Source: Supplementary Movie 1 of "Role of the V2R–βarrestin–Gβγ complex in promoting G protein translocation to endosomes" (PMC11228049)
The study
The authors use energy-transfer (BRET) assays in human HEK293T cells to test how the vasopressin V2 receptor (V2R), βarrestin2 (βarr2) and the G protein subunits Gβγ associate, and how G protein subunits move in the cell after the agonist vasopressin (AVP).

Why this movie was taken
It is live luminescence microscopy of BRETfect, a method in which a luciferase donor (D, βarr2-RlucII), a fluorescent intermediate (I, V2R-mTFP) and a fluorescent acceptor (A, Gγ2-YFP) are combined to detect three proteins coming together. Four panels, left to right, labelled D, DI, DA and DIA: parental HEK293T cells with the donor alone, donor + intermediate, donor + acceptor, or all three. Whether DA cells also carry unlabelled V2R is not stated. Colour is a pseudocolour for the BRET ratio (long-wavelength light over total light, pixel by pixel; 'jet' map, blue low, red high), not separate dyes. AVP is 100 nM; its exact time of addition is not stated. 11 frames; the printed clock runs from 00:00:00 to 00:16:40 (read as h:min:s, about 100 s per frame). No scale bar.

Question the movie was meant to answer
Does the BRET ratio change over time after AVP, where in the cells, and does this differ between the four combinations?

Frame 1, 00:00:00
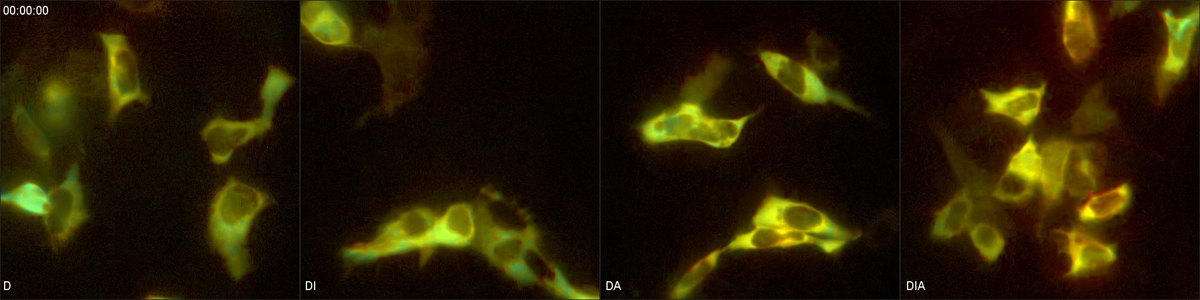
These HEK293T cells carry parts of a vasopressin-signalling complex. V2R is a Gs-coupled receptor: when AVP binds, V2R activates Gαs and Gβγ, then GRKs phosphorylate its tail and βarr2 docks there. From other work, V2R holds βarr2 tightly enough to take it into endosomes, and may engage G protein at the same time. All light here starts from βarr2-RlucII, so brightness reports where βarr2 is, while the ratio reports whether an energy acceptor lies within roughly 10 nm. The DIA cells test whether V2R-mTFP relays energy from βarr2 to Gγ2-YFP when all three gather.

At this first time point βarr2 is mostly cytosolic, filling cell bodies and processes around darker nuclei, which fits its known nuclear export. No cell shows clear βarr2 puncta, so there is no visible endosomal clustering. Most cells in all four conditions have a low-to-middle ratio; donor alone is not zero, presumably because RlucII emission spills into the long-wavelength band. A few DIA cells already have a higher ratio, strongest along their margins. This could be basal proximity, high acceptor expression or early AVP action; fainter rims in donor-only cells mean edge signal needs caution. Cells also differ within each condition, probably through uneven transfection, so each is best compared with itself over time.

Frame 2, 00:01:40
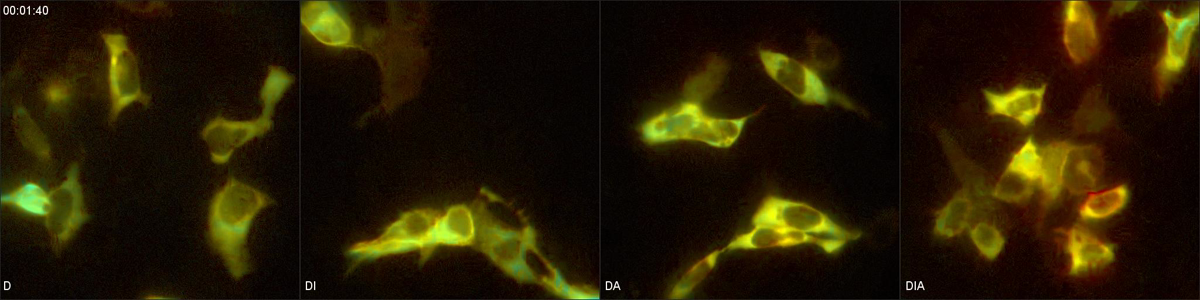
Βarr2 begins to leave the cytosol in the DI cells. In the brighter cell of the pair the nucleus stands out less against the cytosol, its outer margin brightens, and the rounded cell's rim sharpens too. A sharper focus could brighten edges, but would make a nucleus more distinct rather than less, so this probably marks βarr2 moving to V2R-mTFP at the plasma membrane, as after AVP. Donor-only and DA cells keep their dark nuclei. No cell shows clear puncta.

In DIA the ratio starts to rise. One cell rises sharply along one edge, and several others, including the upper two and the bright cluster cell, shift slightly the same way. V2R, βarr2 and Gβγ meeting at the membrane could do this, though a one-sided rim can also arise if the cell shifts between the two wavelength exposures.

Donor-only cells drift to a slightly higher ratio too. They have no acceptor, so this cannot report proximity, and the weakest DIA shifts should be read with that in mind. A blurred donor-only cell, probably rounded and above focus, loses much of its glow, more likely by moving than through signalling.

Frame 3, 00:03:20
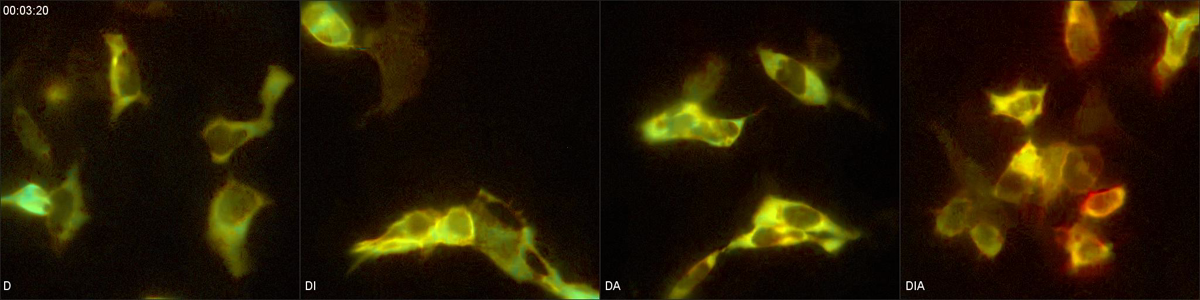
Βarr2 is clearly redistributing in the DI cells: nuclei lose their dark contrast, most strikingly in the cell beside the pair, as thin bright outlines form. That is what V2R-mTFP at the plasma membrane would do to the cytosolic pool, because an emptier cytosol no longer outlines the nucleus and membrane above and below the focal plane lights the whole cell evenly. DA and donor-only nuclei stay dark, so the shift depends on the tagged receptor being present.

DIA cells now show a broad rise in BRET ratio, as expected if AVP brings βarr2 close to V2R and Gβγ. The two cells below the cluster respond strongly, and the upper two, the spiky cell and the clustered cells rise as well, usually further at their margins than in their centres. Even the dimmer rounded cell gains along its rim.

Donor-only cells continue a slow upward drift, and DI and DA shift by a similarly small amount, so drift does not explain the DIA rise. V2R-mTFP probably relays energy from βarr2 to Gγ2-YFP at the membrane. The sharpest one-sided rim could still be partly cell movement. No βarr2 puncta are clear.

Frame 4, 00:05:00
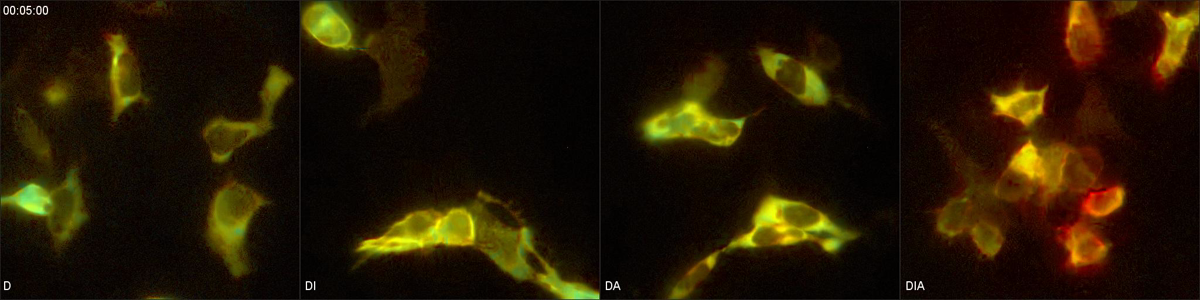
The βarr2-V2R-Gβγ association strengthens across almost the whole DIA population. The upper two cells, the spiky cell, the clustered cells and the two cells below them all shift to a higher ratio together, most of them further at the margin than in the centre. A simultaneous rise in many separate cells is hard to explain by movement of one edge, so it supports AVP-driven assembly. The dimmer rounded cells join in, with a smaller nuclear shadow than at the start, so some βarr2 has probably left their cytosol too.

In DI, βarr2 relocation is nearly complete in the cell beside the pair: its nucleus can no longer be picked out and its edges and fine processes stand out as thin lines. The brighter paired cell shows a strong margin around an even interior. Yet the DI ratio rises no more than in donor-only cells, which suggests that βarr2 docking on V2R-mTFP alone adds little long-wavelength light. The DIA rise therefore probably needs energy to pass on to Gγ2-YFP.

DA and donor-only cells keep cytosolic βarr2 around dark nuclei and drift only slightly. No clear puncta are present, so endosomal delivery remains unseen.

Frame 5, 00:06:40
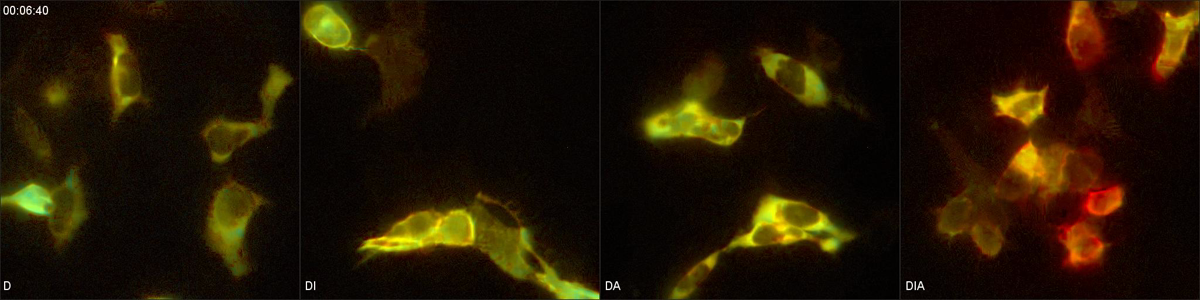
The βarr2-V2R-Gβγ association keeps building in the DIA cells, now by deepening within cells that have already responded. The two strong responders below the cluster rise again through their bodies, and the left of the two upper cells climbs with them as a third strong responder. In the bright cell of the cluster, the margin and thinner flank move to a higher ratio ahead of the thick centre, where unrecruited cytosolic βarr2 probably dilutes the signal from complexes at the membrane. A small brighter patch appears in its lower flank; it could be clustered βarr2, but folded membrane or cell overlap could look the same. The dimmer cells rise more slowly.

Donor-only, DI and DA cells drift only slightly, so a shared drift cannot account for the DIA rise. In DI, βarr2 stays arranged as outlines over an even interior, consistent with binding to V2R at the surface. That the DIA signal is still climbing means complexes form faster than they are lost, which fits V2R's known stable hold on βarr2. The lower strong responder has a higher-ratio patch inside its outline, but without discrete puncta this could be overlying membrane rather than endosomes.

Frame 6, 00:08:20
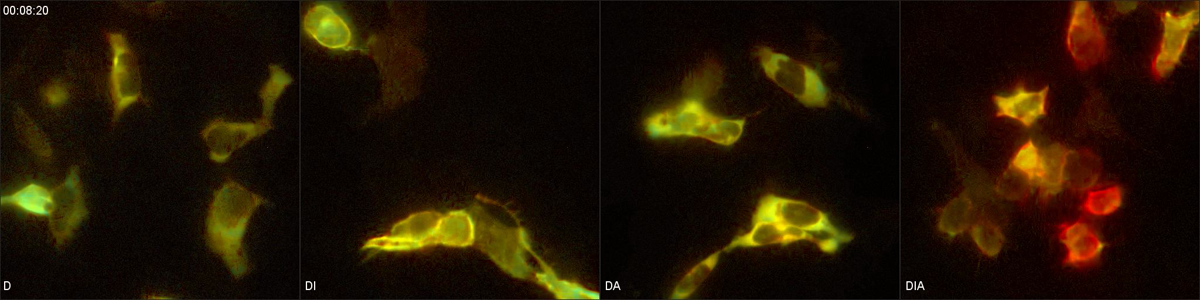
The βarr2-V2R-Gβγ association is still deepening in the DIA cells. The upper of the two strong responders below the cluster now has a high ratio through nearly its whole body, including the end that had lagged. In the lower one, the high-ratio patch widens across the dimmer interior. If that region is the nucleus, which holds little βarr2, light from complexes in the membrane above and below would be diluted less there, so this need not mean internalisation. One tip of this cell drops in ratio, more likely a small edge movement than local disassembly. The left upper cell and the dim cell at the right of the cluster also rise.

The bright cluster cell rises only slightly, and the dim rounded cells move modestly, so speed and extent still differ between cells, probably with the balance of the three sensors. Dimness itself does not decide the response, since the dim cell at the cluster's right is among the strong ones.

Donor-only, DI and DA cells show no comparable rise. The small patch in the cluster cell's lower flank persists, but βarr2 forms no clear puncta elsewhere, so the complexes accumulate while their delivery to endosomes is not resolved.

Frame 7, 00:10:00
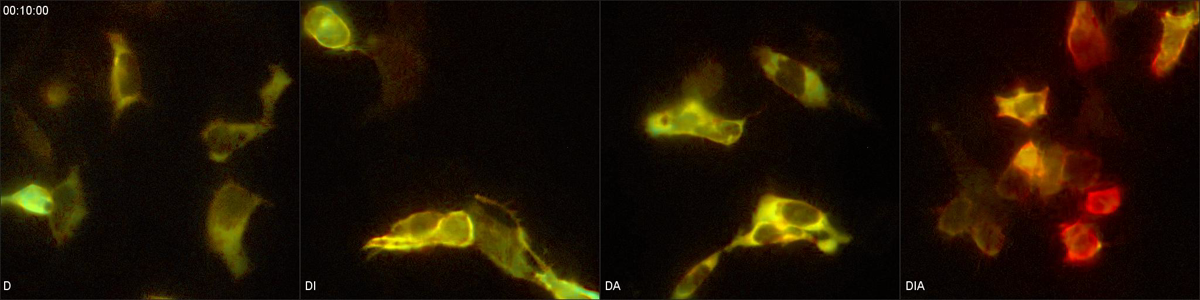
The βarr2-V2R-Gβγ association is still strengthening in the strongest DIA responders. The lower of the two below the cluster shifts to a higher ratio across most of its body, including cytosol that had lagged behind the rim, while the upper one is high almost throughout. Nearly half of the upper cell now sits at the top of the display range, so a plateau there would not prove that assembly has stopped. The lower cell's low-ratio tip persists, so it is not a one-frame flicker; it could be a small protrusion or a continuing edge offset.

The bright cluster cell gains slightly, mainly at its upper margin. The dim rounded cell beside the cluster gains more than equally dim donor-only cells drift, so βarr2 is probably being recruited there as well, only less visibly.

In the DI cell beside the pair, a faint brighter patch of βarr2 begins to stand out from the otherwise even interior. This could be an early cluster of βarr2-bearing vesicles or a membrane fold, and it is too weak to decide. The DIA responders' high ratio shows sustained proximity, probably through V2R's stable hold on βarr2, without showing whether the complexes remain at the surface or have entered small, unresolved endosomes.

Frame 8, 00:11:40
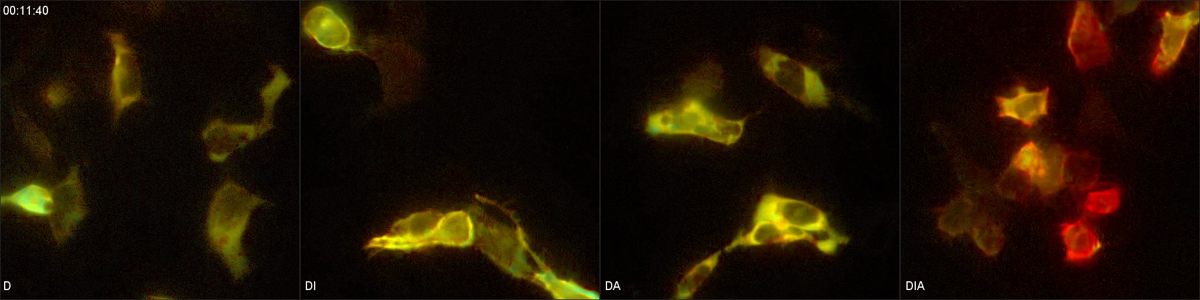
The βarr2-V2R-Gβγ association is still advancing in most DIA cells, but in smaller steps than before. In the bright cell of the cluster the flanks move to a higher ratio while the lower-ratio centre shrinks, as expected if membrane complexes accumulate until they outweigh the pool of unrecruited cytosolic βarr2. This cell also looks more mottled, and the patch that has sat in its lower flank for several frames is still there. It could be βarr2-bearing endosomes gathering, but folded surface membrane or cell overlap could look the same.

The upper strong responder loses its last lower-ratio interior and about two thirds of it is at the display limit, so little further gain can be shown there. The lower one stays high, strongest around its periphery, and its low-ratio tip persists. The two DIA cells at the top edge upward, the left one now nearly as high as the strong responders.

Donor-only, DI and DA cells change only slightly. In the DI cell beside the pair, the fine edge remains at a higher ratio than the body and the interior patch of βarr2 is clearer than before, so some βarr2 may be collecting inside the cell.

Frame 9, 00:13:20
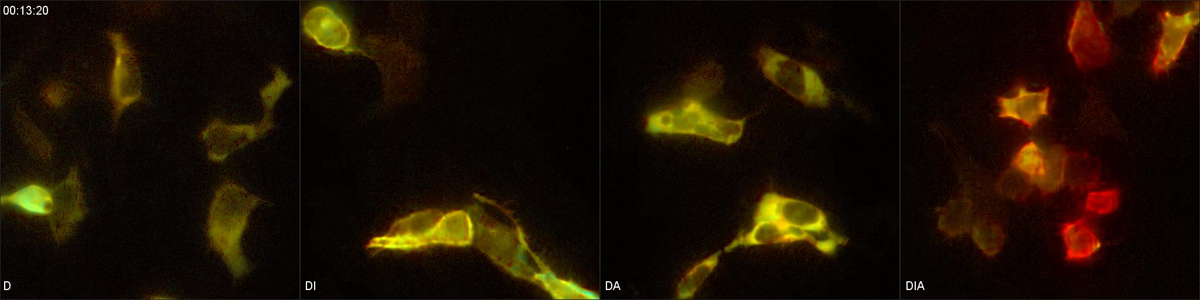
The βarr2-V2R-Gβγ association is close to its plateau in most DIA cells, with small gains confined to the slower ones. The bright cluster cell holds essentially the same ratio as before, keeping a lower-ratio centre inside higher-ratio flanks, while the dimmer cell pressed against it gains along its far margin. The spiky cell above also rises, chiefly at its edges and tips, where membrane is plentiful relative to cytosolic βarr2.

The two strong responders change little. Most of the upper one is at the display limit, but neither falls back, so there is no sign of complexes coming apart.

The patch in the cluster cell's lower flank persists, which rules out random noise. It could be βarr2-bearing endosomes, though folded membrane remains possible. The DI cell beside the pair also keeps its interior patch of βarr2, so V2R may be carrying a little βarr2 inward there.

Donor-only, DI and DA cells stay nearly unchanged, so the late DIA gains are not explained by general drift.

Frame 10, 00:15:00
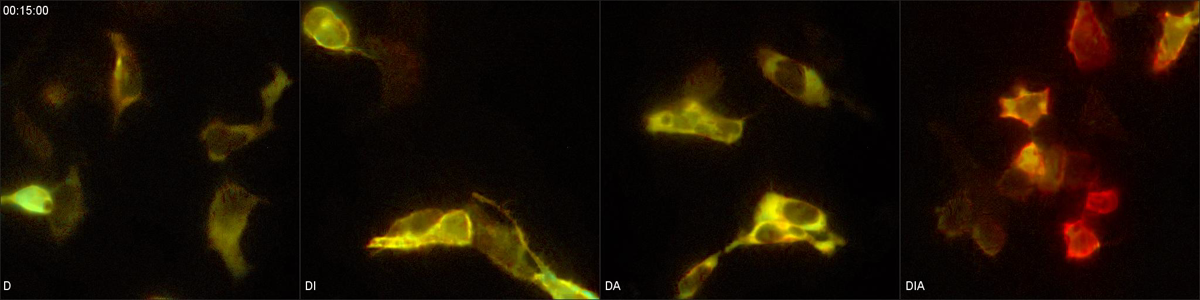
The βarr2-V2R-Gβγ association is levelling off: DIA cells keep their high ratio but no longer climb together. The two strong responders hold, though most of the upper one is at the display limit, so only the lower one can show a true plateau. In the bright cluster cell the centre slips to a slightly lower ratio while its margins stay high, a change no larger than ordinary frame-to-frame variation. The rim-over-centre pattern still fits complexes at the membrane around a pool of unrecruited cytosolic βarr2. The spiky cell and the neighbour pressed against the cluster cell are the ones still gaining.

The cluster cell's mottling is smoother, but its lower-flank patch remains. In the DI cell beside the pair the interior patch of βarr2 is brighter against its surroundings, and the thin edge stays at a higher ratio than the body. Vesicles carrying V2R and βarr2 could explain the patch, but nothing here marks endosomes.

Donor-only, DI and DA cells barely change. A plateau would fit recruitment balancing dissociation, with V2R probably still holding βarr2 stably.

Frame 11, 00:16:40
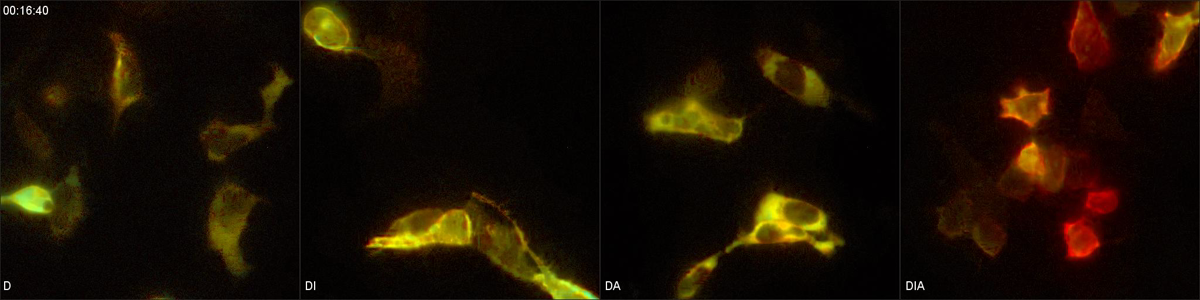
The βarr2-V2R-Gβγ association is sustained to the end of the movie in DIA cells. The spiky cell still gains, as its low-ratio pockets rise toward the level of its margins, while the cluster cell and the strong responders hold steady. The lower responder's low-ratio tip and dark hollow largely disappear, which makes both more likely shape or focus effects than stable structures. No DIA cell falls back, so there is no sign of the complexes coming apart.

In DI, the cell beside the pair keeps a thin, higher-ratio margin that has stood out for many minutes, and its interior patch of βarr2 is now at its clearest. βarr2 is therefore still held at the edge, probably on V2R-mTFP, and some may have entered vesicles, though a membrane fold is not excluded. In DA and in the well-lit donor-only cells, βarr2 still surrounds dark nuclei, so the relocation seen with V2R-mTFP has not happened there.

The cluster cell's mottling has nearly gone, so it gives only weak support for endosomes. The large, lasting ratio rise belongs to DIA cells and was led by their margins. It fits AVP-driven assembly at the membrane; where the complexes end up remains unresolved.

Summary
V2R is a Gs-coupled receptor that, once bound by AVP and phosphorylated, recruits βarr2; other work shows it holds βarr2 into endosomes and can engage G protein at the same time (PMC10586804). At 00:00:00 βarr2-RlucII fills the cytosol around darker nuclei in all four conditions, and DIA cells already have a somewhat higher ratio. From 00:01:40 to 00:05:00 βarr2 relocates in the DI cells: nuclei lose their dark contrast and thin outlines appear, as expected if it moves to V2R-mTFP at the plasma membrane. DA cells and the well-lit donor-only cells keep cytosolic βarr2 around dark nuclei. Over the same minutes the ratio rises in nearly every DIA cell, margins usually ahead of centres. About four fifths of the final shift is reached by 00:06:40 and the plateau by about 00:11:40 to 00:13:20, with a few slow cells still gaining. Nothing reverses by 00:16:40, so βarr2, V2R and Gβγ probably remain close together. Donor-only cells dim, probably as substrate runs down, and drift steadily upward in ratio.

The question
Largely answered. The ratio rises strongly and lastingly only in DIA cells: compare 00:00:00 with 00:03:20, 00:06:40 and 00:11:40. It appears at margins first in most cells, then across whole bodies in the strongest. Among equally bright regions, DI and DA change about as much as donor-only cells, roughly a third of the DIA shift on the display scale, so neither shows a clear response in ratio. DI responds in location instead: βarr2 leaves the cytosol for the cell edge. Together these support AVP-driven proximity of all three proteins, with V2R-mTFP relaying energy to Gγ2-YFP. The movie does not settle AVP dependence, because the addition time is unknown and there is no vehicle control, nor does it separate plasma membrane from small endosomes. DA is hard to interpret without knowing whether V2R is present, though its unmoved βarr2 suggests little active receptor.

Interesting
1. DIA cells differ in speed and final level: three bright cells and a dim one beside the cluster end near the top of the display, while the bright cluster cell and the spiky cell stop lower. Dim rounded cells also rise, more than equally dim donor-only regions. Sensor balance could set this. The difference is clear, the cause uncertain. Test: measure mTFP and YFP fluorescence in each cell and compare with its ratio curve, or use a stable line.

2. βarr2 reaches the edge of DI cells within minutes, but only two persistent bright patches suggest vesicles: one inside a DI cell from about 00:10:00, and one in the DIA cluster cell from about 00:06:40 to 00:15:00. In the paper's second movie bright spots become obvious only after roughly 30 minutes, mainly in cells lacking Gα, so such clustering can be seen with this kind of imaging. Work in HEK293 cells puts peak βarr recruitment to the plasma membrane at about 10 minutes (PMC10586804), so this movie may mainly capture the surface phase. Confidence is low to moderate. Test: confocal imaging with membrane and early-endosome markers, and a dynamin inhibitor.

3. The two strong DIA responders below the cluster become more compact, and the DI pair draws in its free end, mostly before 00:10:00. Receptor signalling to the cytoskeleton is possible, but so are stress or ordinary motility; DA and donor-only cells also shrink somewhat. Confidence is low. Test: measure cell area with AVP, vehicle or a V2R antagonist, and with a ROCK inhibitor.

